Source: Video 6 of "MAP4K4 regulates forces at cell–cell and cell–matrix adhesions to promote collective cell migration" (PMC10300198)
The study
The authors use A431 cells, a human squamous epidermoid carcinoma line that forms small clusters (about 6–15 cells) at low density, to test what the kinase MAP4K4 does in collective cell migration. They remove it, inhibit it with drugs, or overexpress it.

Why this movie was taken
It belongs to the overexpression experiments. The cells were infected with a lentivirus so that they make wild-type MAP4K4 fused to eGFP, and were plated to form clusters on glass-bottomed slides. Control A431 cells were filmed for comparison in a separate movie. Single panel, live confocal imaging: DIC (grey) shows the cells, and eGFP–MAP4K4 (green) shows where the fusion protein is and roughly how much each cell expresses. One frame per minute; the paper describes 2 h recordings, but this file has 81 frames. No clock or scale bar is visible in the first and last frames.

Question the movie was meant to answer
How do A431 cells expressing eGFP–MAP4K4 behave over time, including their contacts with neighbouring cells, and does this vary with expression level?

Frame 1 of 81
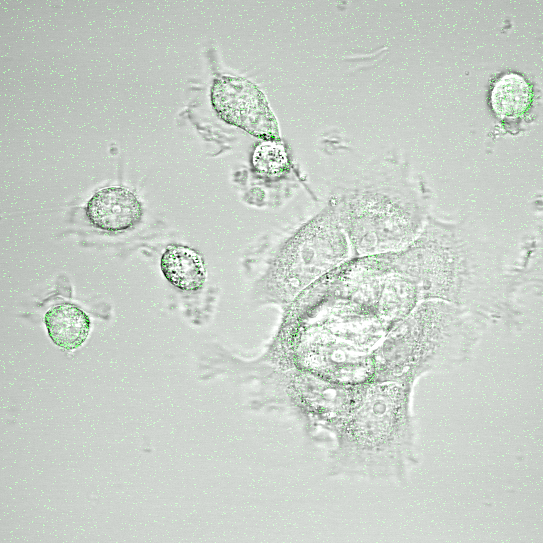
A431 cells are epithelial: cadherin-based junctions hold neighbours together, actomyosin puts those junctions under tension, and integrin adhesions grip the glass beneath thin lamellae. A cluster moves as a unit only if protrusion, contraction and adhesion turnover are balanced among its members. In other cells, MAP4K4 speeds focal adhesion dissolution and integrin turnover [PMC5955425], so excess eGFP–MAP4K4 tests whether tipping that balance loosens cells from the substrate or from each other.

At the start, one cluster of roughly eight or nine cells is cohesive. Its outer cells are spread into thin, ruffled lamellae and meet along mostly continuous borders, though the border between the two upper cells already shows a narrow bright slit. The cells at its centre are thicker and crowded, perhaps partly overlapping. Smooth concave edges between its protruding margins suggest contractile tension along the free border.

Around it, six cells sit outside the cluster, compact or rounded, several with thin fibres or residue on the glass that probably mark earlier retraction; two of them still touch. Two of the six carry clearly more eGFP–MAP4K4, while other equally compact ones are faint, so rounding alone does not make a cell bright. In the cluster the protein is weaker, low over nuclei and strongest along some inner borders. One frame cannot show whether the single cells left a cluster or never joined one.

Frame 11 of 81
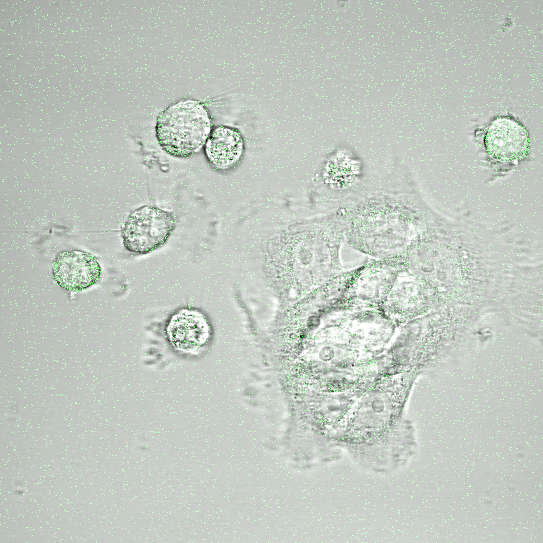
The cluster is starting to lose one of its internal contacts. Where its two upper cells meet the central mass, the slit between them opens within a few minutes into a small triangular gap that persists. Three-cell corners concentrate tension in epithelia, so actomyosin pull there probably exceeded adhesion, but the gap could close again. The rest of the cluster stays joined while its margins protrude and retract. On the side facing the field edge, its lamella meets a thin sheet reaching in from a cell outside the view, so a new contact may be forming as the other opens.

The single cells crawl in different directions, several by a body diameter or more in ten minutes. Most move toward the textured patches beside them, so those I called retraction residue are more likely ruffling lamellae at the front. The pear-shaped cell pulls in its tapered end and rounds; its smaller partner loses its fibre toward the cluster but stays beside it. Another cell flattens into a spindle, then shortens.

The rounded cell now above the cluster came from outside, too fast for crawling; it probably drifted in. The two cells brightest for eGFP–MAP4K4 stay about three times brighter than the fainter single cells, yet they travel no farther, so expression does not obviously set speed here.

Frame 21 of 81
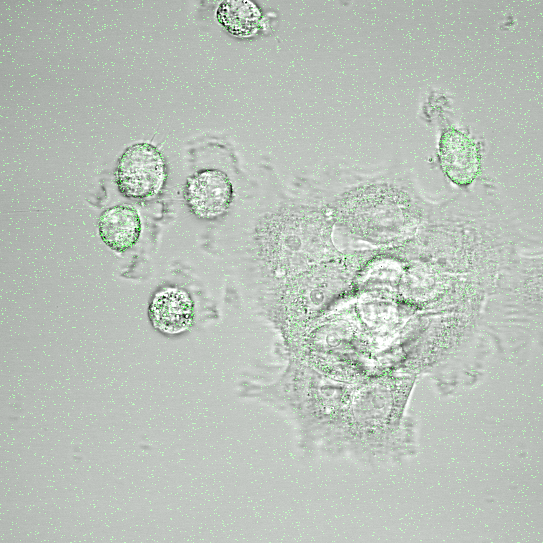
The cluster's broken contact keeps opening rather than resealing. The gap beneath the upper cell widens steadily into a crescent, probably because that cell's pull still exceeds local adhesion. Elsewhere the cluster stays joined, its thick central cells jostling while lamellae at the edge extend and withdraw.

Outside it, the smaller partner of the touching pair breaks away and spreads. Over about five minutes it stretches into a spindle with lamellae at opposite ends, then abruptly pulls one end in and rounds near the other. Slow stretching then fast recoil suggests opposing fronts pulling until one end's adhesions let go. Its former neighbour crawls the other way, trailing fibres, and ends almost beside a different single cell. Contacts among single cells thus look brief.

The others travel behind ruffles that shift around the cell, turning as they go. Cells with brighter and fainter eGFP–MAP4K4 both migrate, so expression level does not obviously separate them. The cell suspected of drifting crosses the field and disappears, supporting that reading.

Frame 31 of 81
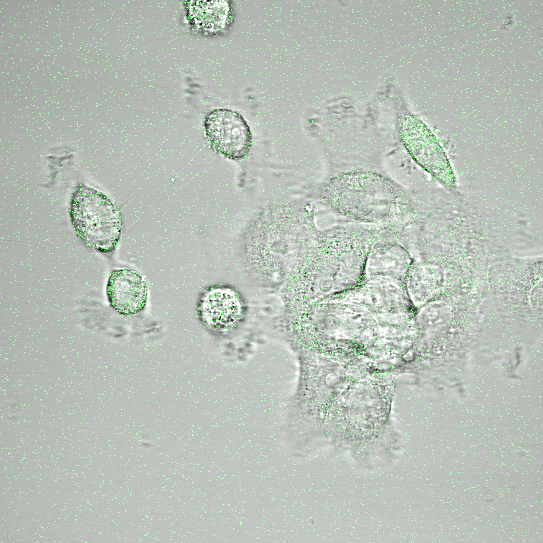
Contacts between single cells keep forming and failing within minutes. The larger, fainter cell and one of the two bright for eGFP–MAP4K4 press together, stay joined for about six minutes while the pair pivots, then pull apart with ruffling lamellae on opposite sides. A thin tether still links them, so adhesion probably formed but could not withstand opposed traction.

The cluster meanwhile gains a neighbour. On the side facing the field edge, the body of an outside cell moves in behind its lamella. Its front first abuts the cluster along a sharp straight line, and that line then fades, so the two sheets probably overlap or adhere. Adhesion is therefore still possible in these cells.

The cell with the strongest eGFP–MAP4K4 signal stretches into a spindle, its front pulling away while its tapered rear lags near the cluster. It stays equally bright after elongating, so its higher expression is genuine and not a rounding effect. Another single cell approaches the cluster but has not clearly joined it.

The cluster's upper cell pushes a broad lamella into free space, yet the gap behind it shifts and narrows, so the steady opening I described has stalled without resealing. A lower protrusion extends, then withdraws, and the central cells stay joined along sharper borders.

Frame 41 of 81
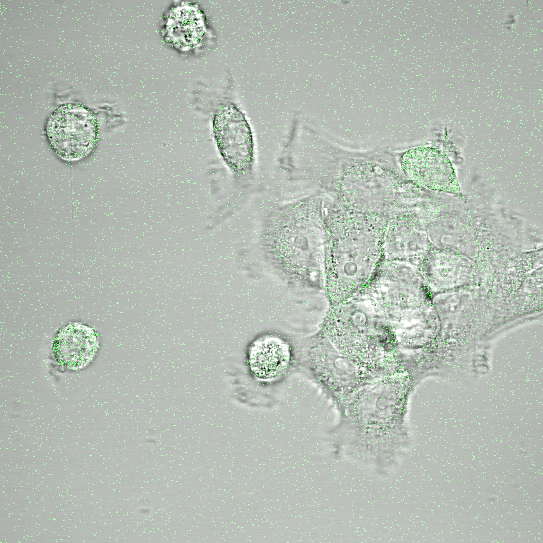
The cluster is repairing its internal contact and gaining cells at the same time. The gap beneath the upper cell shrinks within about five minutes to a slit and then a small remnant at one corner, as the cell behind it spreads into the space. The upper cell's ruffled lamella is still extended while this happens and shortens only afterwards, so advance of the inner cell, rather than easing of the outward pull, probably brings the membranes together. The opening I read as loss of contact was transient. The leftmost member's border is now straight and sharply outlined, either a junction under tension or a narrow cleft.

On the side facing the field edge, the cluster and the outside cell become one continuous sheet, and a single smooth concave arc now spans both. That fits a shared contractile edge, so the two groups have probably joined.

The single pair does the opposite: its tether gives way within about a minute, and both cells round and migrate apart behind ruffles, leaving only a thread between them.

The cell brightest for eGFP–MAP4K4 shortens, broadens and settles against the cluster's upper margin, so high expression does not prevent contact, although a junction is not proven. The rounded cell also comes close to the cluster, its ruffles facing away.

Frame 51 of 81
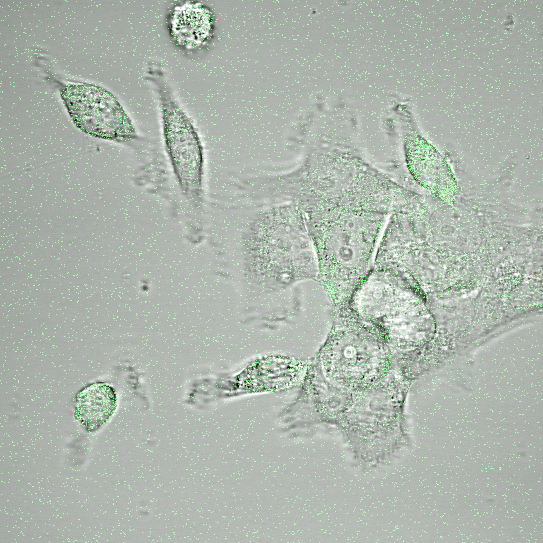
The cluster is being stretched by its own members, and its internal borders are taking the load. The leftmost and upper cells extend lamellae outward, while the border between the upper-central cell and its inner neighbour straightens over about five minutes into a sharp, bright line. It may be a junction under tension or a narrow cleft; DIC alone cannot say. The free edge beside the leftmost cell deepens into a smooth bay, which fits contractile tension, yet the members stay connected. At the centre, the thick cells bunch into a dome as the flatter ones spread.

Two outside cells touch the cluster while their fronts point away. The rounded one makes contact, then elongates over five minutes with its rear still held. The brightest eGFP–MAP4K4 cell likewise becomes a spindle, its tapered rear against the margin. Both probably adhere there while protruding outward, and neither has integrated.

The former pair's thread is no longer visible. One partner stretches into a spindle, as does its other neighbour, while the second partner crawls on, more compact.

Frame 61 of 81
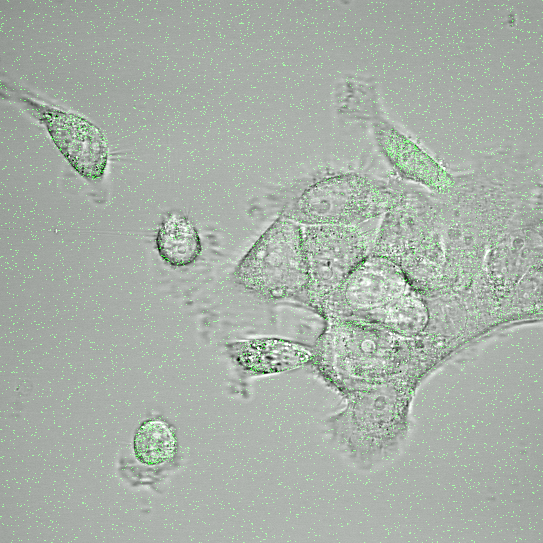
The cluster is pulling inward while its members stay connected. The upper cell withdraws its broad lamella and thickens into a dome, and the leftmost cell trades its ruffled front for a straight, taut edge, both fitting a shift from protrusion to contraction. As this pull eases, the bright line beside the upper-central cell fades and shortens, leaving a small triangular space crossed by fine strands. That favours a narrow cleft bridged by residual adhesions or retraction fibres over an intact junction. A thin lamella enters the bay below the leftmost cell. On the opposite side, borders sharpen around the cells that joined, and the shared edge stays smooth.

Both outside cells keep their tapered contacts. The brightest eGFP–MAP4K4 cell enlarges its outward lamella without detaching, while the other shortens toward its attached end, so attachment there outlasts changes in protrusion.

The central spindle collapses within about two minutes into a compact cell nearer its lower end, another rapid recoil. The other cell bright for eGFP–MAP4K4, far from the cluster, turns, its ruffles swinging to the new leading side. The small partner that had spread and then recoiled, rounded and stationary for about 35 minutes, now slides out of view at roughly a body diameter per minute. That is too fast for crawling here, so it has probably lost its grip on the glass and drifts.

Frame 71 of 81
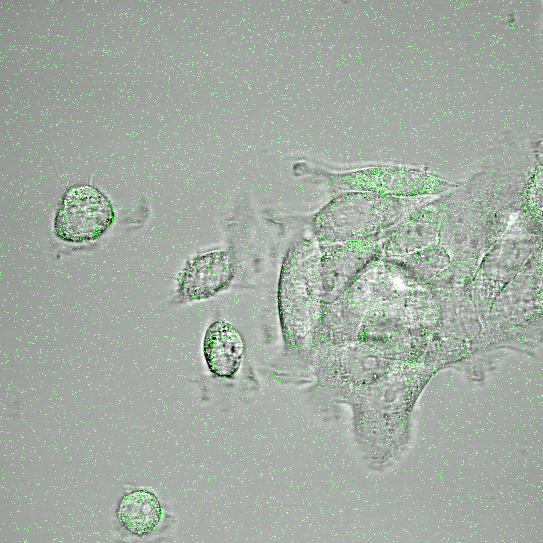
The cluster is rounding up: contraction now dominates along the free margin around the leftmost cell while members stay joined. That cell gives up its pointed tip within about three minutes, then bows into a smooth convex arc that flattens against its inner neighbour, leaving fine strands on the glass, probably retraction fibres. The bay below it fills in. The bridged cleft beside the upper-central cell narrows to a thin line, so relaxing the outward pull probably lets membranes meet again, although resealing is unproven.

eGFP–MAP4K4 gathers into a bright patch in the upper-central cell, close to this border with the upper cell, about three to four times the typical cluster level. It may mark protein at a strained contact or only pooled cytoplasm; one marker cannot tell.

The two outside contacts diverge. The less bright cell lets go within about two minutes, rounds and turns away, so the attachment I called lasting was also temporary. The brightest eGFP–MAP4K4 cell instead swings alongside the upper margin, and its front lamella shrinks to a thin, knobbed process. High expression therefore does not prevent prolonged contact here. More cells enter view on the side that merged, joined by clear borders.

The far-left cell pulls in its long process within minutes and rounds, its ruffles now on another side.

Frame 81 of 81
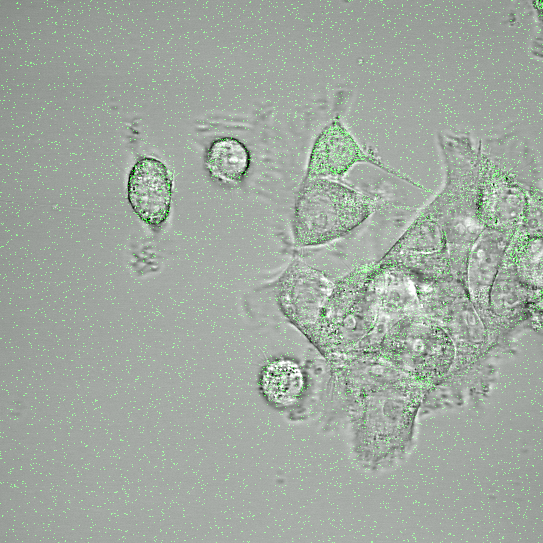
The cluster is now failing at its upper margin. The upper cell separates from its inner neighbours along the line of the earlier cleft, so the resealing I considered did not hold. A gap opens within about three minutes, then widens into a broad space as the upper cell draws in its tapered rear. Fine fibres span the space, and the bridge to the leftmost cell thins to strands, which suggests that the last adhesions are being pulled out. The bright eGFP–MAP4K4 patch stays with the inner neighbour at the edge of the gap.

The upper cell leaves pressed against the cell brightest for eGFP–MAP4K4, which rebuilds an outward front and trails a thin process to the cluster. Their shared border persists on one side, so the pair may be pulling away together, though which cell drives it is unclear. The leftmost cell re-spreads lamellae outward, and the central dome flattens, fitting a return from contraction to protrusion.

One single cell approaches the lower cluster behind ruffles; others keep crawling separately. Overall, contacts form, stretch and break at both fainter and brighter expression. In the study's control movie, by contrast, an isolated cell joins a cluster within about ten minutes and stays, and no member leaves over two hours. One movie of each kind suggests that MAP4K4 loosens contacts but cannot prove it.

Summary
A431 cells stay together when cadherin junctions withstand the opposing pulls of actomyosin and lamellae gripping the glass through integrins. Here that balance shifted repeatedly. At 0 min a cluster of about eight or nine cells was cohesive, with six compact cells outside it. Within 10 min a slit between the upper cells had opened into a gap; it widened to 20 min, then had largely closed by 40 min as the inner cell spread into it. Meanwhile, single cells crawled, turned, and paired for only minutes (about 21–33 min) before separating, and stretched spindles recoiled abruptly.

On the side facing the field edge, an outside cell's lamella met the cluster within 10 min, abutted it along a line at 20–28 min, and formed one continuous sheet with it by about 35 min. The cluster therefore probably merged with another group. Straight borders and deep bays around 50 min fit tension, and contraction dominated at 60–70 min. By 80 min the upper cell had separated from its inner neighbours, paired with the cell brightest for eGFP–MAP4K4, while most of the cluster stayed connected.

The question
Partly. Cells expressing eGFP–MAP4K4 are motile and their contacts are labile: cluster borders open and close (frames 1–41), single-cell pairs separate (29–34), one outside cell holds the cluster for about 20 min and lets go (43–63), and the upper cell detaches from its inner neighbours (73–81). Cohesion is not abolished, because most members stay joined and the merged side holds (35–81). In the control movie, an isolated cell joins within about ten minutes and stays, and no member leaves over two hours. The contrast fits weaker contact stability under MAP4K4, but it rests on single movies.

Expression does differ. Two of the six outside cells are about three times brighter than the fainter ones, whether round or elongated, so this is not a rounding effect. They do not crawl faster: both move about one to one and a half body diameters in ten minutes, within the fainter cells' range. One bright cell pairs only briefly; the other keeps contact with the cluster (41–81), yet ends in the departing pair. A dose effect is therefore unresolved. Most single cells were already outside at frame 1, so their origin is unknown.

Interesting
1. The upper cell leaves one set of neighbours while keeping its border with the brightest cell. A bright eGFP–MAP4K4 patch appears beside the failing border about ten minutes earlier, but stays with the inner cell. In one of the study's companion movies, the protein concentrates at the contact of a high-expressing cell that then detaches. Local MAP4K4 might weaken this contact too, or the patch may be pooled cytoplasm and the bright cell may simply pull. The separation is clear; its cause is a guess from one case. Mosaic cultures with labelled E-cadherin and junction laser cuts could test this.

2. Single cells stretch slowly into spindles, then collapse within about two minutes. This suggests stored tension released when one end's adhesions fail. One such cell stays rounded for about 35 min and is then swept away, as if its grip never recovered. I am fairly confident of the recoil, less so of its cause. Imaging paxillin with traction force microscopy, with and without myosin or MAP4K4 inhibition, would show whether adhesion disassembly precedes it.

3. The cluster appears to fuse with an outside group while losing cohesion at its upper margin. Contact formation may therefore persist under MAP4K4 overexpression even as junction stability falls. Fusion is likely, but much of the other group lies outside the field. Wider-field tracking with E-cadherin imaging, alongside controls, could compare joining and separation rates.

